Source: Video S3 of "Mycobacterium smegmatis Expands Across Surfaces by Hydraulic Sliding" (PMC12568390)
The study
The authors grow M. smegmatis, a mycobacterium without flagella, on soft 7H9 medium set with different gelling agents, and compare the shape, cell arrangement and movement of the colonies that form. Agarose (0.4% in their standard plates) gives round colonies; Noble agar gives a different colony shape.

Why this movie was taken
It shows the round colony type, for comparison with a matching time-lapse of the other type. Single panel, greyscale transmitted light, apparently without fluorescent markers; the optics (possibly phase contrast) and exact plate are not stated for this movie. In round colonies the paper calls small branching groups of attached cells pseudofilaments. The supplement says the movie covers 4 h 40 min; the main text mentions 12 h of imaging. The file has about 296 distinct frames, so about 1 min apart if evenly spaced (our estimate). No clock or scale bar is visible. The black side bands and dark corners are not part of the sample.

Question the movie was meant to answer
What happens at the edge of a round colony over time, and how do the bacteria there behave relative to one another?

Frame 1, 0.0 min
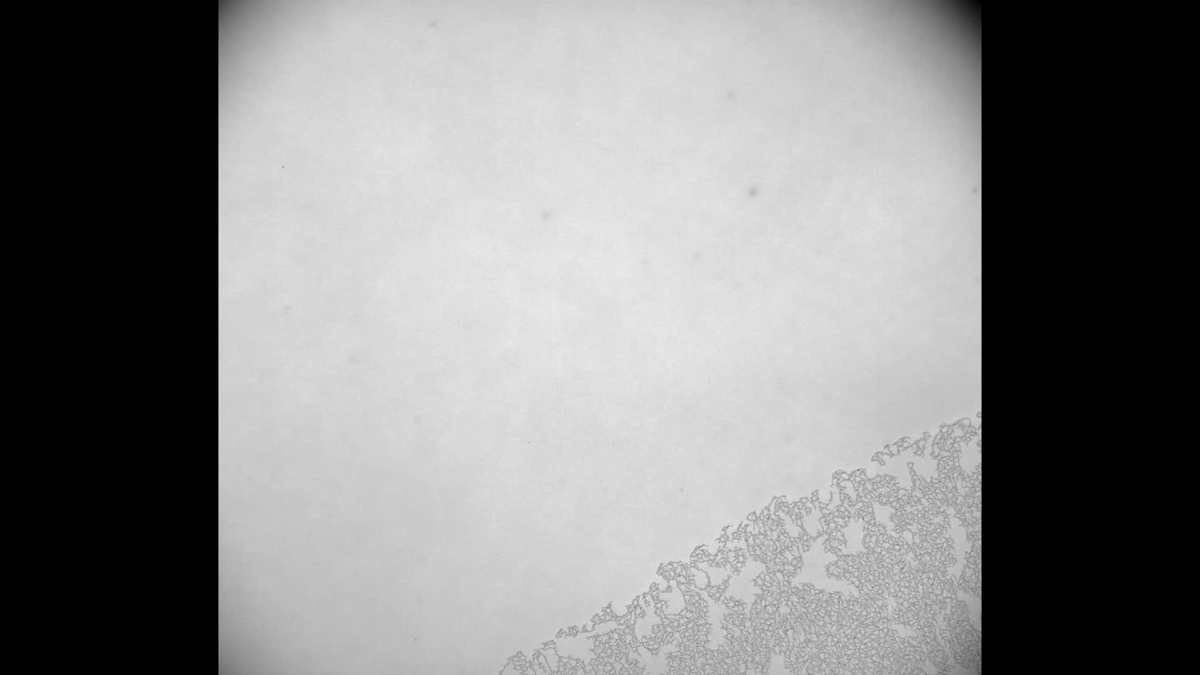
The colony is a sheet of M. smegmatis, rod-shaped mycobacteria that lack flagella, spreading over soft, wet gel. From other work, these cells elongate at their poles and often stay joined after division, bending into V-shaped pairs. Their waxy, glycopeptidolipid-rich envelope lets them slide: growth pushes the population outward while surface lipids and a thin water film lower friction with the gel. No cell needs a motor for this. The gelling agent probably matters because it alters that film and how strongly cells hold to the surface or to each other. The movie asks whether edge cells advance together or separately, and whether they keep their neighbours.

At the start, the colony already forms a thin, connected mesh, apparently one cell layer deep. Its cells meet end to end and at angles in short branching chains, fitting the paper's pseudofilaments, rather than lying in parallel rafts. The mesh is tight in the interior and opens toward the rim into cell-free gaps bridged by chains, so attachment seems to hold the network together where cells are sparse. The front is ragged at the scale of a few cells but follows a smooth overall line, with no long projections or scouts on the bare gel ahead. A single frame cannot show whether it is advancing.

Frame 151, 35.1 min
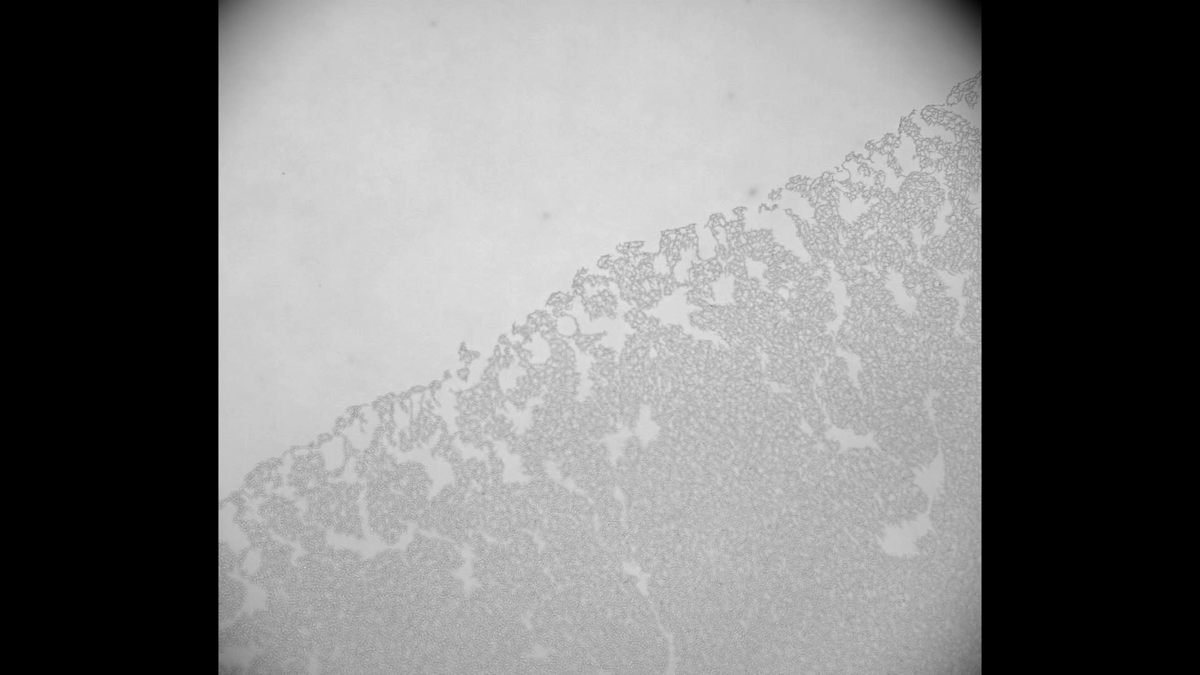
The colony edge is held in place while pressure builds, then breaks free. Until about 16 min most of the rim does not advance, yet from about 13 min one sector bulges outward by a cell length or so, with the interior moving behind it and pinned rim on both sides. Then the whole sheet lurches four to five cell lengths within one image interval, about a minute, with the rim going farther than the interior. It keeps sliding at about two cell lengths a minute near 20 min and roughly one by 35 min. A small mark on the gel ahead of the front shifts half a cell length with the colony in the first eight minutes and then stays put, so the slide is real and not stage drift.

Local division cannot supply this: the visible mesh grows only about 3% along the front and a little more outward. Growth behind the pinned rim probably stored pressure, and loss of pinning, perhaps at the edge of the water film, released it.

Neighbours mostly stay together, as the star-shaped gap and a small ring travel intact. But a thin arch at the rim snaps at about 30 min, and by 35 min one piece stands just ahead of the rim with no visible link, still moving with the sheet.

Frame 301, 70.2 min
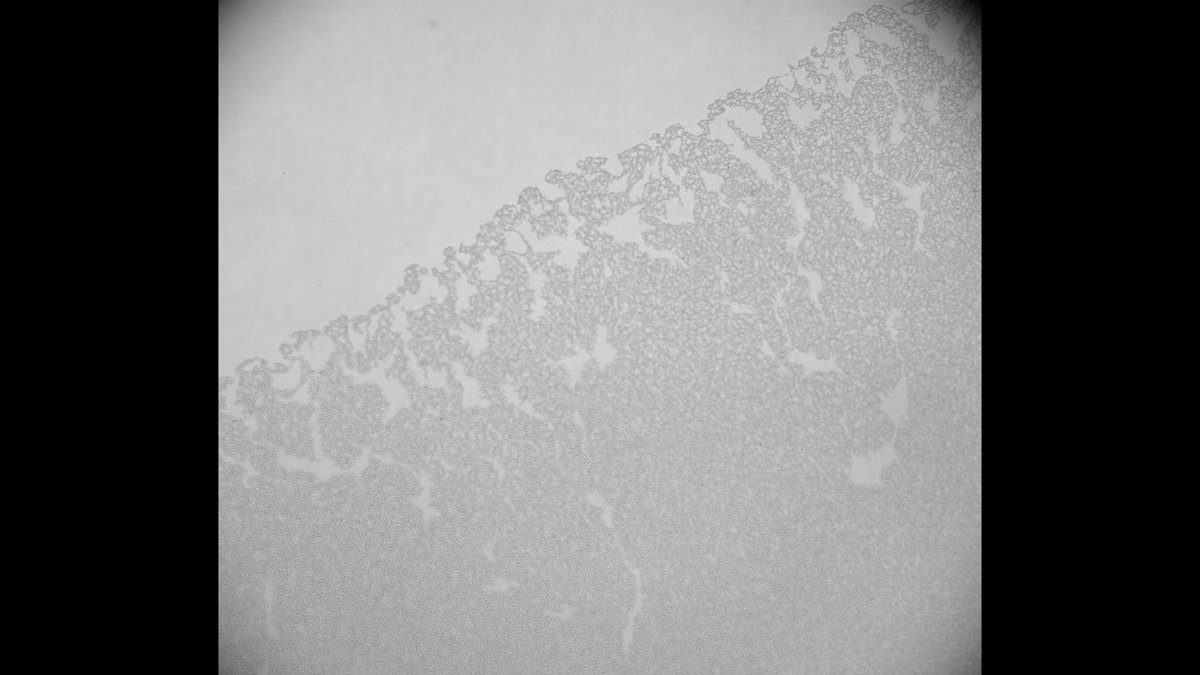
The mesh is expanding from within as well as sliding. Gaps near the rim have moved farther outward than gaps deep in the colony, stretching the mesh between them by about 6%, with only about 1% along the front. That is within what distributed growth could add in 35 minutes if cells double in about three hours, so each cell row probably adds its own elongation to the push from behind. The mark on the gel ahead stays still, so the shared part of the motion is real sliding too. The slide slows from more than half a cell length a minute at the start to about a sixth near 48 min, as expected if the pressure of the earlier release is running down. It then recovers to about a third, perhaps because continued growth takes over.

The cells still keep their neighbours: the star-shaped gap remains recognisable. The links do yield, though. The small ring near the rim is drawn out into a wider gap bordered by a curved chain, so chains probably bend and cells shift under load. The cluster ahead of the rim stays visibly separate for about 20 minutes, yet it travels with the sheet, perhaps carried by the shared water film. At about 57 min a neighbouring rim chain meets it, and it becomes part of the front again.

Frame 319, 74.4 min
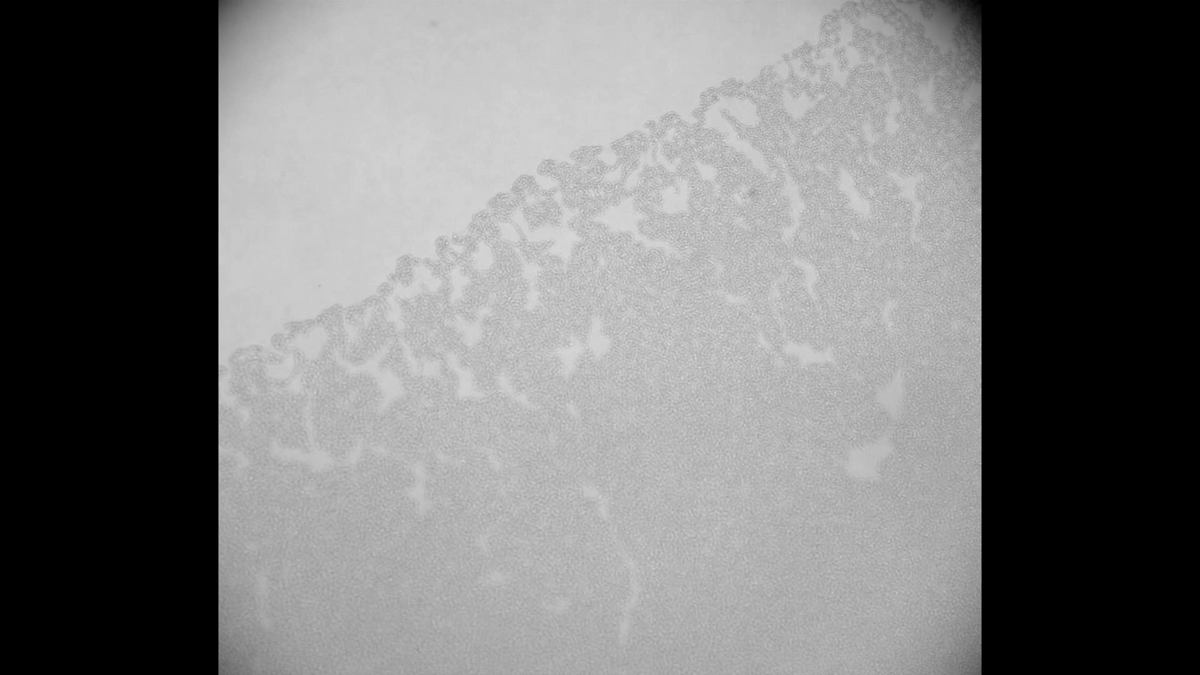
The colony keeps sliding outward as one connected sheet. The rim advances about one and a half cell lengths and the deep gaps about a quarter less, almost at right angles to the front. The motion is gradual, without a sudden slip. The same gaps stay bordered by the same chains, and no cells break away onto the bare gel, so the attachments seem to be holding while the mesh is carried along.

Four minutes is only a few percent of a typical three-hour doubling, so each cell can have elongated by only about 1.6%. The mesh between rim and interior stretches by slightly less than 1%, close to the limit of measurement but in the direction distributed growth predicts. The mark on the gel ahead had kept its place up to this interval, which argues against stage drift. The interior looks more continuous and the rim chains thicker, but focus is being lost, so this is not evidence that cells have filled the gaps.

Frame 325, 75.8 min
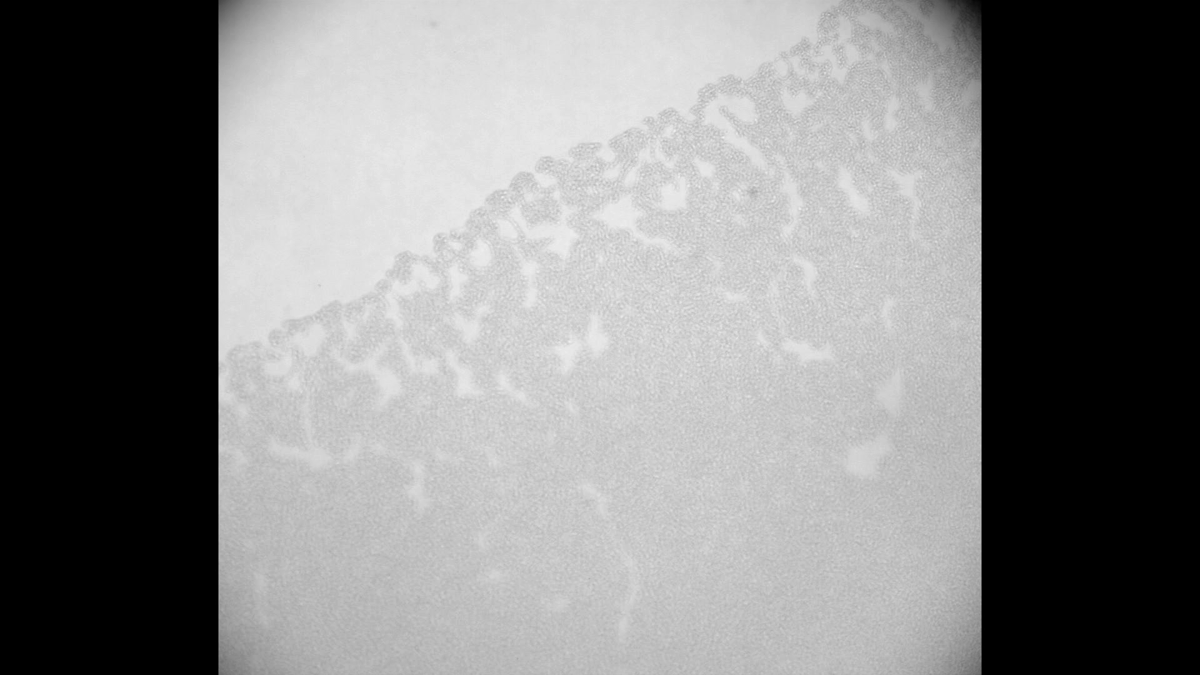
The colony is still creeping outward as one sheet, and nothing in its organisation has visibly changed. The rim clusters and the gaps just behind them shift toward the bare gel by less than half a cell length, about what the previous interval's pace predicts for little more than a minute. The rounded groups of cells along the front keep their order and the star-shaped gap keeps its outline, so no neighbour exchange or breakaway is visible.

In this time, cells that double in about three hours would lengthen by less than 1%. That is too little to show as new cells or wider gaps, but when summed over a broad interior it could probably still move the rim this far. The deep gaps move slightly less than the rim, as that picture expects. The gaps stand out more and the rim cells look softer because illumination and focus changed together, so this does not show cells clearing from the gaps or the rim thickening.

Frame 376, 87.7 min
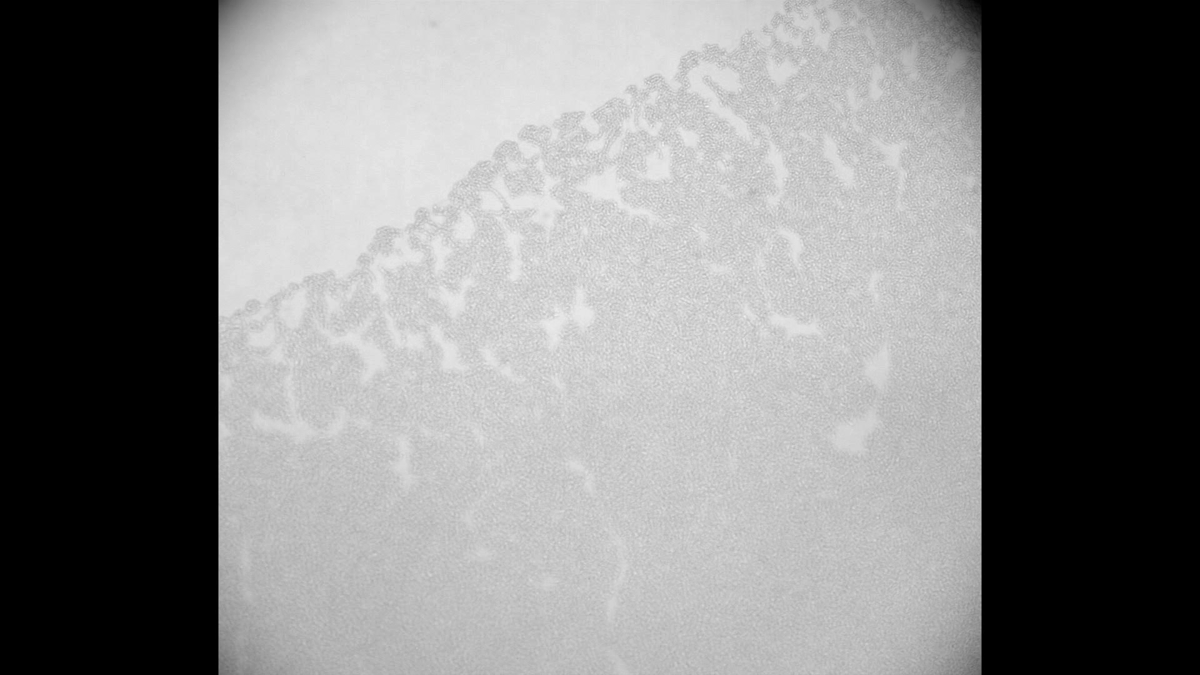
The colony expands outward again, and growth inside the mesh is probably contributing. The rim advances four to five cell lengths at a fairly steady pace, while gaps deep in the colony move only two-thirds to four-fifths as far, so the mesh between them stretches by roughly 2.5%. Uniform stage drift cannot create that difference. Cells doubling in about three hours would add 4–5% in 12 minutes, the same order.

Gaps lying side by side along the front hardly separate, so the stretch is mainly outward, and a small magnification change with refocusing is a poor explanation. Neighbours probably block sideways expansion, leaving the open gel as the easiest way out.

Focus has partly returned, enough to show cell texture but not every rod, and the attachments have held: the thin strand bridging two gaps behind the rim survives, the gaps remain open and recognisable, and the rounded rim clusters keep their order. No cell has left the sheet. The rim has not visibly thickened, so its smoother look in between was only lost focus.

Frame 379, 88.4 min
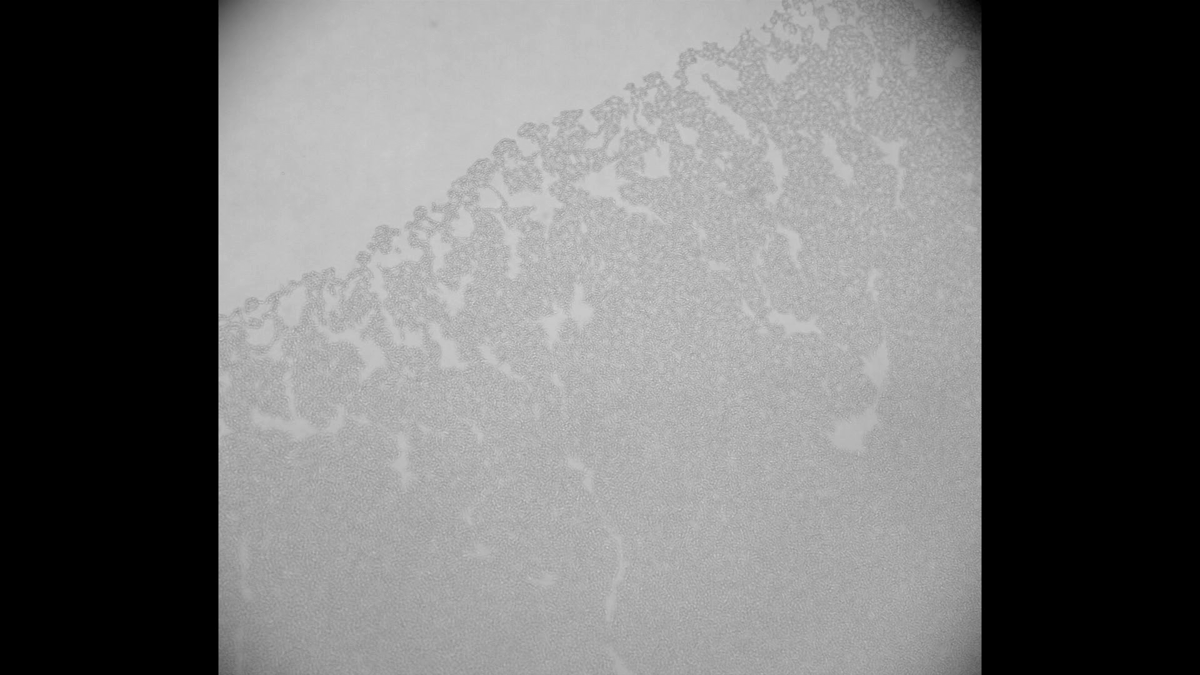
The colony's organisation does not visibly change in this short interval. The rim and deep gaps shift outward by about a third of a cell length, the deep gaps slightly less. Cells doubling in about three hours would lengthen by well under 1%, so this fits slow, growth-driven sliding continuing at its earlier pace.

Sharper focus does show how the rim is built. The rounded groups are small, compact clusters of rods, many joined to their neighbours or to the sheet behind by chains only one or a few cells wide. In at least one place the space behind the rim seems to open onto the bare gel, so the front is probably a string of tethered pseudofilaments rather than a sealed band. That opening was probably blurred over before and need not be a new break.

The thin bridging strand persists and no cluster detaches.

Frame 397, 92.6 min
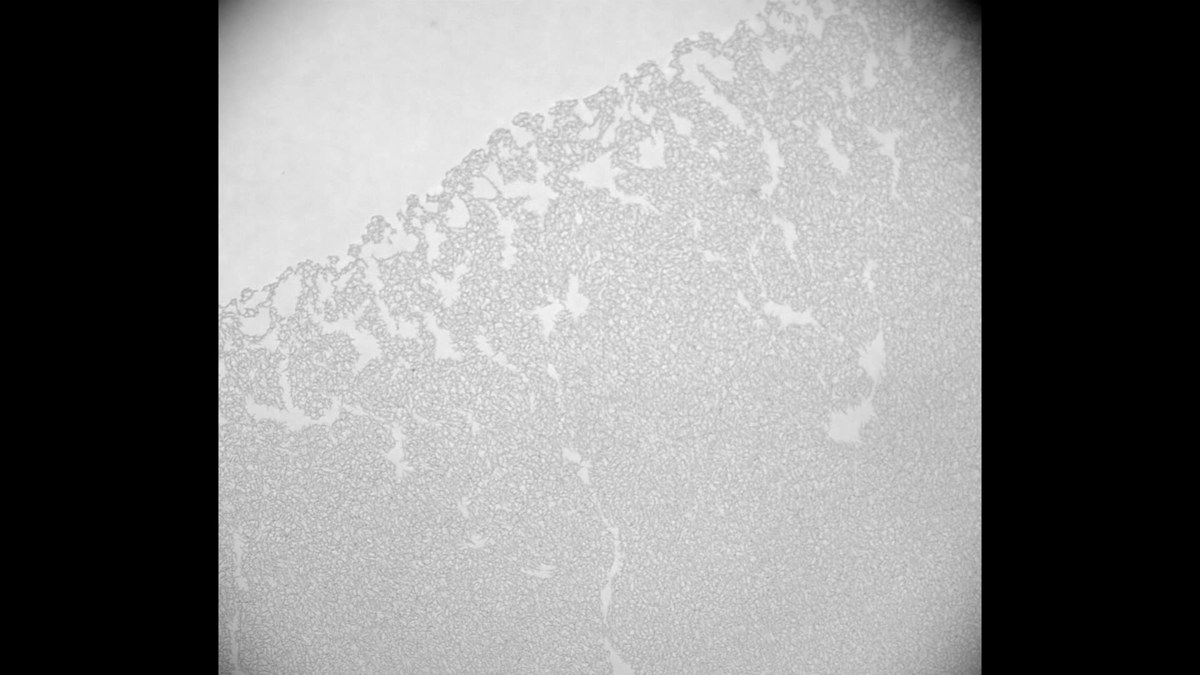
The colony keeps sliding outward as a linked sheet, by roughly one and a half cell lengths at the rim and without a sudden slip. Deep gaps move slightly less than the rim, stretching the mesh by about 0.6%. Cells doubling in about three hours would add about 1.6% in four minutes, so the direction fits distributed growth but the difference is near the limit of measurement. Stage drift is unlikely: the mark on the bare gel ahead is in focus again and lies where it did 20 minutes ago. The darker speck that holds its place over the moving cells is different and probably lies in the optics.

Sharper focus shows that rods throughout much of the interior join in small loops around tiny cell-free pores, so "tight" earlier did not mean solidly packed. Parts of the front are arches only one or a few cells wide, anchored at both ends. Rods project into the larger gaps, perhaps because the mesh is pulled open there. The thin bridging strand survives and no cluster detaches, so these slender links still hold neighbours together as the sheet moves.

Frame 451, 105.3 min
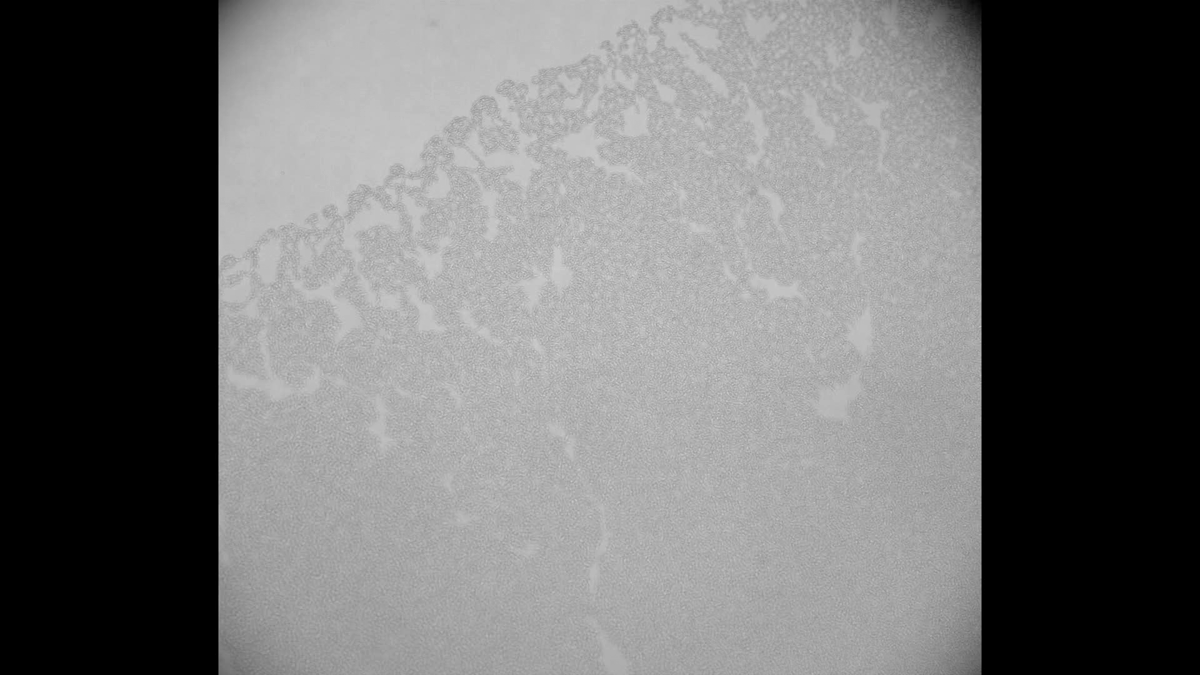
The colony keeps expanding outward at a fairly steady pace, driven by motorless sliding that growth probably powers. The rim advances about 30–40% farther than the deep interior gaps, stretching the mesh between them outward by roughly 2–3%. That is more than uniform stage drift could produce, but less than the approximately 5% that cells doubling in three hours could add. Some new length may go into sideways spread, which is under 1% here, or tiny pores, though refocusing limits this estimate.

At the front, links form as well as hold. Two openings between neighbouring rim clusters become bridged by short chains within the first several minutes, and the bridges remain when focus is sharp again, so neighbouring pseudofilaments probably touch and join as they grow. One small knob of cells appears to move slightly farther than the larger cluster beside it, yet it stays tethered by a narrow chain. The thin bridging strand, star-shaped gap and order of rim clusters persist, so neighbours remain largely together. The interior's smoother look now reflects lost focus and dimmer light, not filled pores.

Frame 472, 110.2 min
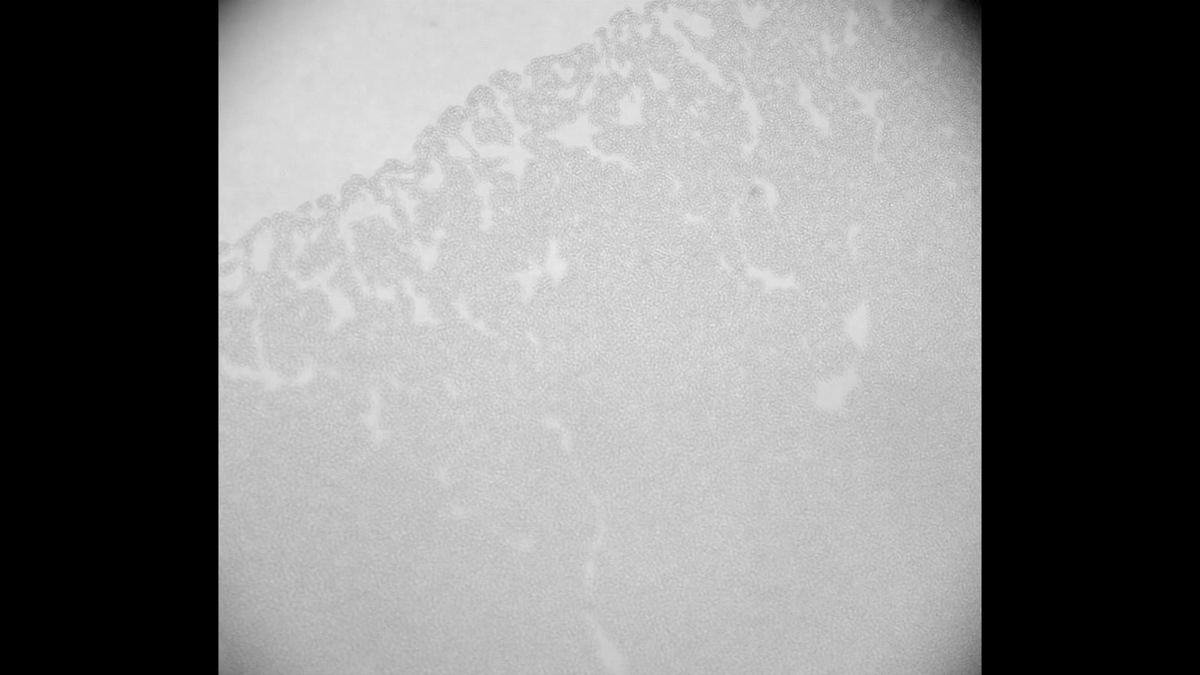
The colony keeps sliding outward as a linked sheet, by about one to two cell lengths at the rim. The deep gaps and the long interior crack move somewhat less. That difference points the same way as distributed growth, but cells doubling in about three hours would elongate by only about 2% in five minutes, so with this focus it is only weak support.

The small knob that had moved ahead now stands out less. The larger cluster beside it seems to have moved slightly farther and made up much of the lead, though blur could add to this impression. As with the earlier jutting cluster, the lead was brief. Tethers probably limit how far one pseudofilament can get ahead, while growth behind pushes its neighbours up to the same line.

The thin bridging strand, the star-shaped gap and the arches at the front persist, and no cells detach. The rounder, more sealed-looking rim comes with softer focus, so it does not show that openings between clusters have closed.

